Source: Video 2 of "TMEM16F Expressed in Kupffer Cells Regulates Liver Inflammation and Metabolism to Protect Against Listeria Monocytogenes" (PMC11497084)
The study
The authors infect mice with the bacterium Listeria monocytogenes and ask in which cells, and how, the calcium-activated lipid scramblase TMEM16F matters during infection. They compare wild-type mice with TMEM16F knockout mice.

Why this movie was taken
To follow the plasma membrane of Kupffer cells (resident liver macrophages) in the living animal by intravital microscopy of the liver. Mice received 1×10^8 CFU of GFP-expressing Listeria intravenously; 1 h later propidium iodide (PI) was injected and imaging began right after. Left panel: WT; right panel: TMEM16F KO. Green: Listeria (the paper does not explain the dimmer, widespread green in the tissue). Blue: TIM4, marking Kupffer cells. Red: PI, a nucleic acid dye that cannot cross an intact plasma membrane. White arrows were added by the authors. Each panel has its own clock (h:min:s), from 0:00:00 to about 1:14 in the last usable frame. Scale bars 10 µm.

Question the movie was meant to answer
What happens to the shape and plasma membrane integrity of infected Kupffer cells over time, and does it differ between the two genotypes?

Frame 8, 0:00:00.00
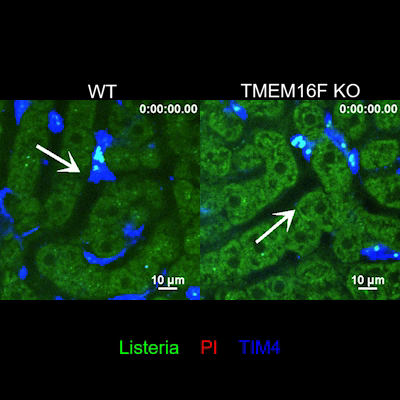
Kupffer cells sit in the liver sinusoids, where they catch bacteria from passing blood and normally kill them in phagosomes. Here TIM4-marked cells lie along the dark, blood-filled channels between cords of hepatocytes; the hepatocytes show round, dark nuclei within a dim glow that is probably autofluorescence. An hour after injection, capture has already happened in both genotypes: bright Listeria clusters lie within the TIM4 outlines, including the arrowed WT cell and several KO cells, while little bacterial signal appears elsewhere. They are probably engulfed, though this view cannot separate phagosomal from cytosolic bacteria.

Listeria is known to secrete listeriolysin O, a pore-forming toxin that opens phagosomes and can injure the plasma membrane. Calcium entering through such pores could activate TMEM16F, which moves lipids between membrane leaflets, exposes phosphatidylserine and, in other cells, has been linked to membrane repair. The experiment asks whether losing it changes how infected macrophages hold their membrane together.

For now, no PI signal is visible in either panel, so no Kupffer cell shows detectable loss of membrane integrity. WT cells are mostly spread or elongated. Most KO cells also follow the sinusoids, but one heavily loaded KO body is a compact, rounded lobe about 9 µm across, holding nearly as much Listeria signal as the whole, much larger arrowed WT cell. The KO arrow marks a sinusoid edge with almost no TIM4 signal, so no infected cell can be followed there yet.

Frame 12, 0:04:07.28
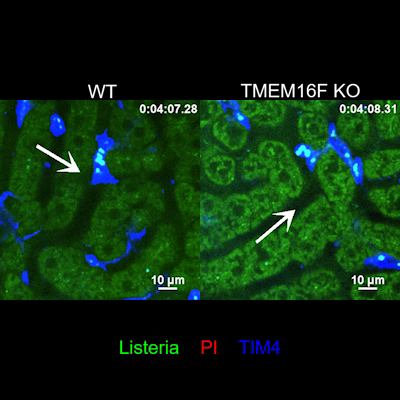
Kupffer cells of both genotypes hold their bacterial load and an intact plasma membrane through these four minutes. No PI signal appears, although the dye is already in the blood, so any listeriolysin pores are too few, too small or too quickly repaired to let detectable dye reach nucleic acid.

The arrowed WT cell keeps its angular, spread form, and its Listeria clusters stay inside the TIM4 outline. The KO cells likewise keep their clusters and their places along the sinusoid walls, so neither genotype newly blebs, rounds or detaches.

The crescent-shaped WT cell now looks thinner with a rounded end, and TIM4 signal more clearly bridges two KO cell bodies. Hepatocyte nuclei change in the same frames, so a shift in focal depth probably exposes other parts of these branched macrophages. The bridged KO bodies may belong to one cell or to touching neighbours. The whole KO tissue also slides about 6 µm while the arrow stays put, so the arrow is not tied to an anatomical place; it still points at no distinct Kupffer cell.

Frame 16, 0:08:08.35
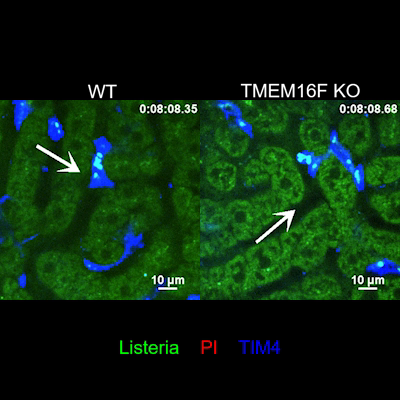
Infected Kupffer cells of both genotypes still contain their bacteria behind a membrane that excludes PI, now about 68 minutes after infection. In the arrowed WT cell, the Listeria clusters keep almost the same order and spacing along the cell's waist, and the KO clusters also stay in place. Listeria that has escaped into the cytosol and recruited actin moved at about 20 µm per minute in HeLa cells (PMC4534642), so this stillness argues against widespread actin-driven movement. The bacteria are probably still confined, most simply in phagosomes, although cytosolic bacteria that have not yet polymerised actin would look similar.

The arrowed WT cell's upper end loses its fine point and looks blunter, which could be an early retraction of a protrusion. However, the branched WT neighbour thins while the crescent-shaped cell broadens, so a changing focal plane is at least as likely. No KO cell newly rounds or blebs while the KO tissue keeps sliding slowly beneath the arrow, so no genotype difference in membrane integrity is visible yet.

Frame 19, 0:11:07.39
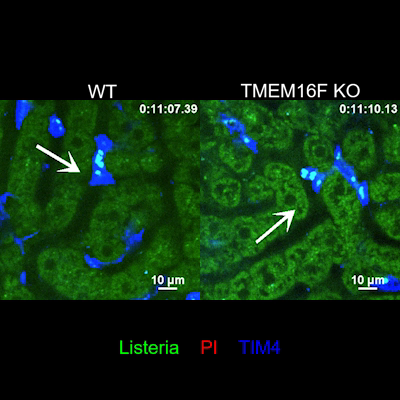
Kupffer cells of both genotypes still hold their Listeria behind a membrane that excludes PI, now about 71 minutes after infection. The arrowed WT cell keeps its narrow waist, broad base and ordered bacterial clusters. Its upper end stays blunt but retracts no further, so the earlier blunting has not developed into rounding.

The joined KO cells move roughly 10 µm in three minutes together with the neighbouring hepatocytes, so the liver is shifting, probably with breathing or slow tissue drift, and the macrophages are not migrating. The drift carries these infected cells toward the fixed arrow, so they could be its intended target.

At the free end of the KO cell, one compact Listeria mass now appears as two lobes about 5 µm apart, a split that comes at about 10 minutes. Phagosomes may have shifted or separated slightly, but a small change in focal plane could do the same, and it is not evidence of bacterial escape or growth. Neither genotype yet shows membrane failure.

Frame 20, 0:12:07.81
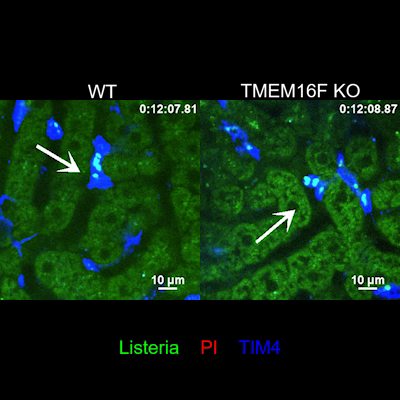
Over this minute, the infected Kupffer cells of both genotypes stay intact. None takes up detectable PI, and none rounds or blebs about 72 minutes after infection. The arrowed WT cell keeps its narrow waist and broad base, with its Listeria clusters in the same order.

The joined KO cells again shift a few micrometres together with the adjacent hepatocytes and sinusoids, so the tissue is still drifting and the macrophages are not crawling. The drift brings them closer to the arrow's tip, which fits the idea that one of them is its target. Their bacterial clusters keep their relative positions, and the two-lobed mass persists without spreading further, which weakens the case for ongoing separation, growth or actin-driven movement.

TIM4 signal fades in the bridge between the KO bodies and along the middle of the crescent-shaped WT cell. Thin processes leaving the focal plane probably explain this better than cell retraction, since the thicker parts look unchanged. The genotypes still do not differ.

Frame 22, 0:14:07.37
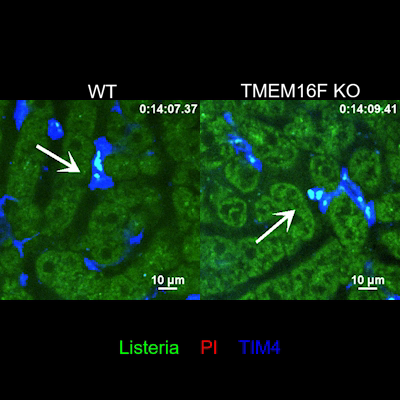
Infected Kupffer cells of both genotypes remain intact about 74 minutes after infection, with no detectable PI entry, rounding or blebbing. Any listeriolysin damage to the plasma membrane is still below what PI can report.

In the KO liver, TIM4 signal returns to the bridge between the two cell bodies, which supports the earlier view that the thin process had left the focal plane and not retracted. The joined cells and adjacent hepatocytes shift several more micrometres together, and hepatocyte nuclei change in the same frames, so the tissue is moving both sideways and in depth. The two-lobed Listeria mass keeps its spacing, again giving no sign of bacterial spread.

In the arrowed WT cell, the upper Listeria clusters now look like one continuous band, while the lower cluster stays separate. Phagosomes may have moved together or fused, but overlap at a new depth is as likely. The genotypes still do not differ.

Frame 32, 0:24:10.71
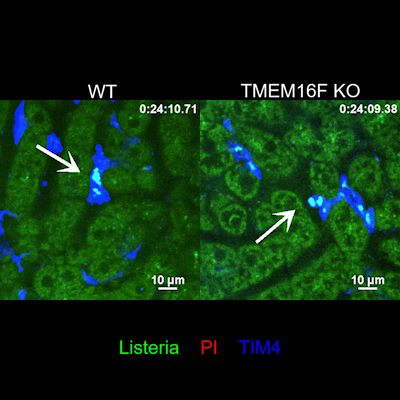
Infected Kupffer cells of both genotypes still exclude PI about 84 minutes after infection, so 24 minutes of dye exposure has revealed no lasting membrane breach.

The arrowed WT cell is the one whose outline changes. Its broad upper end narrows from about 17 minutes and now forms a thin neck with a small rounded tip, while its base stays spread. The narrowing recurs over several frames, so the cell may be remodelling its cortex or withdrawing part of its upper edge. A depth change could still contribute, and one knob is not convincing blebbing. Its lower Listeria cluster elongates and looks two-lobed, which could be bacteria shifting or a phagosome turning; growth cannot be inferred.

The small WT neighbour loses its bacterial signal only in the last step, when the whole tissue shifts and hepatocyte nuclei change, so loss of focus is likelier than killing. The joined KO cells keep their shape and Listeria clusters. One WT cell's subtle change does not yet establish a genotype difference.

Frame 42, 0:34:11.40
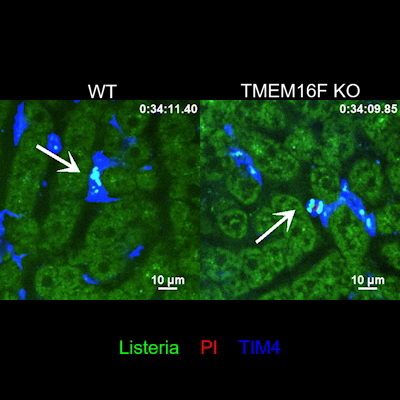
A TMEM16F KO Kupffer cell is the first to lose membrane integrity, about 94 minutes after infection. PI appears between the two Listeria clusters of the rounded lobe near the arrow, absent one minute earlier, so the dye reached nucleic acid fairly abruptly. The central position suggests a nucleus flanked by bacteria, though bacterial or phagosomal DNA could also stain. The lobe was already round, so rounding does not follow the leak. Its compact Listeria clusters first lengthen into parallel bands, then one breaks into smaller, curved groups at 33 minutes, before detectable dye, so the cell's contents rearrange before the breach becomes visible; a TIM4-marked bulge appears at its base with the dye. Listeriolysin damage outrunning repair is a plausible cause; so is programmed lysis, since toxin-producing bacteria including Listeria drive macrophage necroptosis in culture (PMC4676650). The movie shows none of these. The joined KO body keeps its shape and excludes PI, which hints that it is a separate cell.

The arrowed WT cell remains PI-negative and spread. Its small upper knob has been lost and its base extends a thin process, so the earlier narrowing did not progress to rounding. Its small neighbour shows bacteria again, supporting lost focus over killing. One KO cell suggests, but cannot prove, a genotype difference.

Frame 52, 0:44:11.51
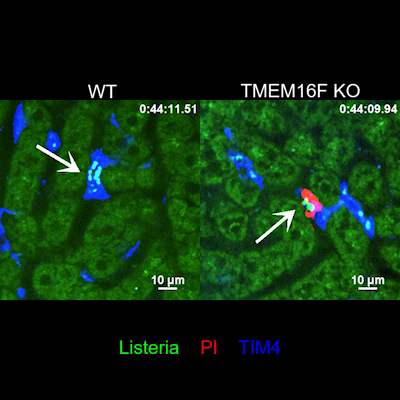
The arrowed TMEM16F KO Kupffer cell goes from first membrane leak to lysis and disintegration within about ten minutes. PI fills a compact, rounded body flanked by Listeria by 37 minutes, supporting nuclear staining over bacterial DNA as its main source. From 39 to 44 minutes the PI-stained material doubles in area and elongates to about 18 µm, and from 42 minutes thin PI strands trail into the sinusoid, so nuclear contents are probably spilling out, perhaps drawn by blood flow. TIM4 signal shrinks around this end, and a small TIM4-marked bleb or fragment stands apart at its edge by 40 minutes. Several Listeria keep their GFP but shift a few micrometres within the wreckage, so the dying cell may release bacteria, though their viability is unknown.

The joined KO body stays spread and largely PI-negative, strengthening the case for a separate cell.

The arrowed WT cell also excludes PI. Its base withdraws a thin process, and its bacteria now resolve into two rows, by rearrangement or refocusing. The genotypes now clearly diverge in these arrowed cells, though as single examples.

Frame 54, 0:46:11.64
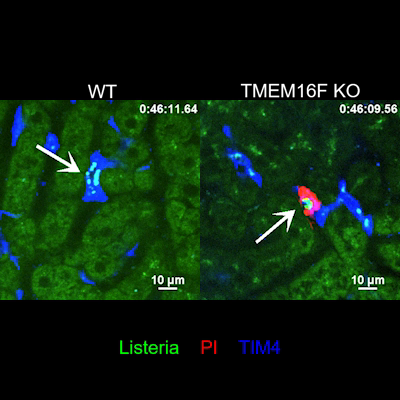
The ruptured TMEM16F KO Kupffer cell keeps releasing nucleic acid about 106 minutes after infection, with no sign of slowing. The PI-stained material keeps nearly the same length but its area grows by about a quarter in two minutes, roughly the same rate as over the preceding minutes, so it swells around the wreck and does not simply stretch. Its upper edge frays slightly and the strand below looks split, so released material remains tethered there and is not washed away by blood. The Listeria groups draw together into one compact, ring-like cluster, probably carried by shifting debris; this gives no evidence of bacterial escape. The joined KO body and the other infected KO cell stay spread and largely PI-negative.

Nearby KO hepatocytes abruptly lose much of their diffuse glow and nuclear outlines, while bright puncta remain. A tilted change in focal depth is the simplest explanation. A metabolic change or poor perfusion is possible, but without PI uptake there is no sign of hepatocyte lysis.

The arrowed WT cell still excludes PI and keeps its narrow waist, spread base and two bacterial rows, so the genotype contrast persists.

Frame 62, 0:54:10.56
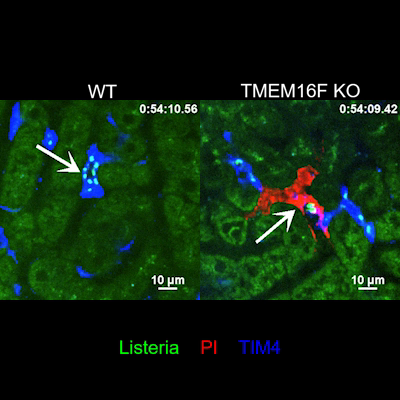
The lysed TMEM16F KO Kupffer cell's slow release turns into a rapid spread along the sinusoids. The PI-stained area grows steadily to 48 minutes, then roughly triples between 49 and 54. Thin PI strands extend beyond the wreck by 49 minutes, mark out branches by 51 and fill in by 53, reaching another infected KO cell. The material now spans nearly 50 µm, far beyond a nucleus, and its forked shape suggests decondensed chromatin spreading through sinusoid branches, probably pushed by blood. Nucleic acid from another dying cell, such as an endothelial cell, or neutrophil traps could contribute, but none of these cells is labelled.

The Listeria stay compact and do not visibly travel with this material, so nucleic acid release is not dispersing them. TIM4-marked debris beside the cluster shrinks, and PI now overlies the sinusoid-facing flank of the nearest joined body; that body keeps its TIM4 and a PI-free interior, so the dye probably coats its surface. The farther body remains PI-negative.

KO hepatocyte glow returns within a minute but dips again repeatedly, which fits an unstable focal depth. The arrowed WT cell still excludes PI and stays spread; its bacteria resolve into separate spots around a dark centre, possibly the nucleus.

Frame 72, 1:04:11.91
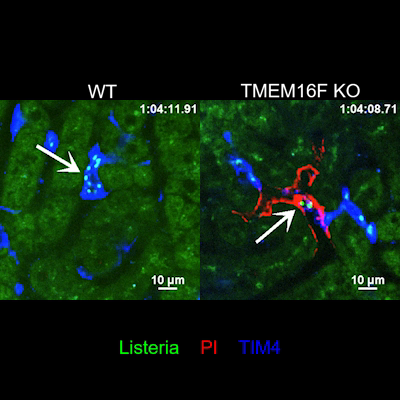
The lysed TMEM16F KO Kupffer cell's released nucleic acid settles from a broad plug into a coating along the sinusoid walls, about 124 minutes after infection. The PI-stained area falls by about a quarter by 58 minutes and then holds nearly steady. PI clears from the middle of the upper branch within two minutes, leaving a ring, then more gradually from the other side branch. Blood probably washes away or compacts loose chromatin while sticky strands hold to the endothelium; paired thin lines flanking the dark lumen below fit this. In infected mouse livers, neutrophil-trap DNA also lines sinusoid walls, anchored partly by von Willebrand factor (PMC4389265). A separate PI patch brightens beyond the upper branch by 56 minutes, carrying the total reach to about 60 µm, after which spreading stops.

The Listeria cluster separates into two compact groups by 59 minutes, a few micrometres apart by the end, and its visible area roughly halves while bacteria in neighbouring KO cells barely change. Some bacteria have therefore left the plane, been carried off or lost GFP; the frames cannot say which. The neighbouring infected KO cells touch the PI material without filling with dye.

KO hepatocyte glow now fades progressively across the field while WT glow does not, from drifting depth or perhaps blocked perfusion.

The arrowed WT cell excludes PI and stays spread, with more bacteria visible in its base, probably through rearrangement or refocusing.

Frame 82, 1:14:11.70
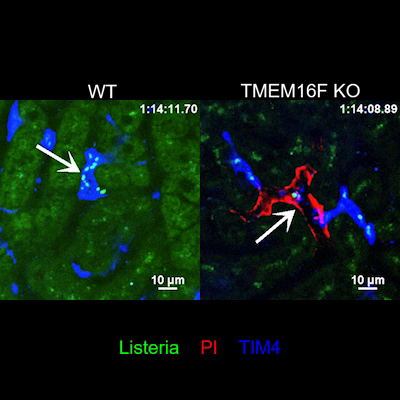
The ruptured TMEM16F KO Kupffer cell keeps coming apart about 134 minutes after infection. From about 69 minutes on the clock, a gap opens in the PI-stained material where the cell body lay, leaving separate pieces along the sinusoid walls, so blood has probably reopened the lumen. The compact Listeria group moves together with TIM4-marked fragments, about 11 µm from its earlier place by 72 minutes relative to the stable neighbouring Kupffer cells, and ends about 8 µm away, its largest displacement so far. It is probably dragged with debris and stays beside the wreck. Its signal shrinks further, but so does that of bacteria in neighbouring cells, so dimming explains much of this step. The outermost PI strand fades and hepatocyte glow keeps falling across the KO field, most sharply in the final frame; a different depth is likely, and poor perfusion remains possible. Both neighbouring infected KO bodies remain spread, with PI only along their edges.

The arrowed WT cell still excludes PI, but Listeria in its base reach the cell margin by 70 minutes and stay there, beyond most TIM4 signal. They may sit in a thin, TIM4-poor protrusion, be leaving the cell, or be newly captured; cytosolic motility is possible but unproven. WT infection is therefore not static, yet its membrane holds. The contrast still rests on one lysed KO cell.

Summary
Kupffer cells capture blood-borne Listeria in the liver sinusoids. Listeriolysin O is known to perforate phagosomes and can injure the plasma membrane, and calcium entering through such pores could activate TMEM16F and aid repair. The movie shows neither toxin, calcium nor repair.

At clock 0, an hour after infection, Kupffer cells of both genotypes already hold Listeria clusters and exclude PI, and they still do at 24 minutes. The KO cell that later lyses is a compact, rounded lobe from the start. Its Listeria clusters break up at 33 minutes, and it first admits PI at 34. A TIM4-marked fragment stands apart by 40 minutes and its PI-stained contents spill out from 42. Release continues without a pause, then from 49 to 54 minutes probable chromatin spreads rapidly through sinusoid branches over nearly 50 µm. Later it hollows into a wall coating and, from 69 minutes, breaks into pieces. Listeria in the wreck separate, shift about 10 µm and lose visible area. Neighbouring infected KO bodies do not fill with PI, although it coats the edge of one.

The arrowed WT cell remodels modestly and its bacteria rearrange, but it stays spread and PI-negative to 74 minutes.

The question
The movie answers this partly. The fate of the two arrowed cells is clear. The infected WT cell changes outline slightly but keeps an intact membrane throughout (0, 24, 46 and 74 minutes). The infected KO cell, already rounded, excludes PI at 24 minutes, leaks by 34, and has fragmented and lysed by 46, with extensive debris at 74. This fits TMEM16F protecting infected Kupffer cells from lysis. It does not establish how often this happens, because only one KO cell clearly lyses and other infected KO cells survive. Nor does it show mechanism: the lysed KO body began with nearly as much Listeria signal as the whole WT cell in a much smaller outline, and single-plane drift limits shape readings.

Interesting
1. The dead KO cell's PI material spreads far beyond a nucleus and clings to sinusoid walls (49 to 74 minutes), as neutrophil-trap DNA does in other infected livers (PMC4389265). Hepatocyte glow fades across the KO field meanwhile, so it might impede flow, though changing depth could do the same. I am confident of the spread, less so of its source. Test with histone, endothelial and neutrophil labels, DNase and a flow tracer.

2. Infected KO neighbours survive, even one touching the debris, while the rounded, densely loaded body lyses. Lysis may depend on bacterial load, vacuole escape or timing. Survival to 74 minutes is clear; the cause is unknown. Test by tracking many cells, counting bacteria per cell, and using listeriolysin-deficient Listeria.

3. The WT cell's Listeria go from a few clusters to many separate spots, some at the cell margin by 70 minutes. They could be leaving phagosomes or moving in the cytosol inside a surviving cell. I am moderately sure of the rearrangement, though refocusing contributes. Test with z-stacks, phagosome and actin markers, and actin-motility-deficient (ActA) mutants.

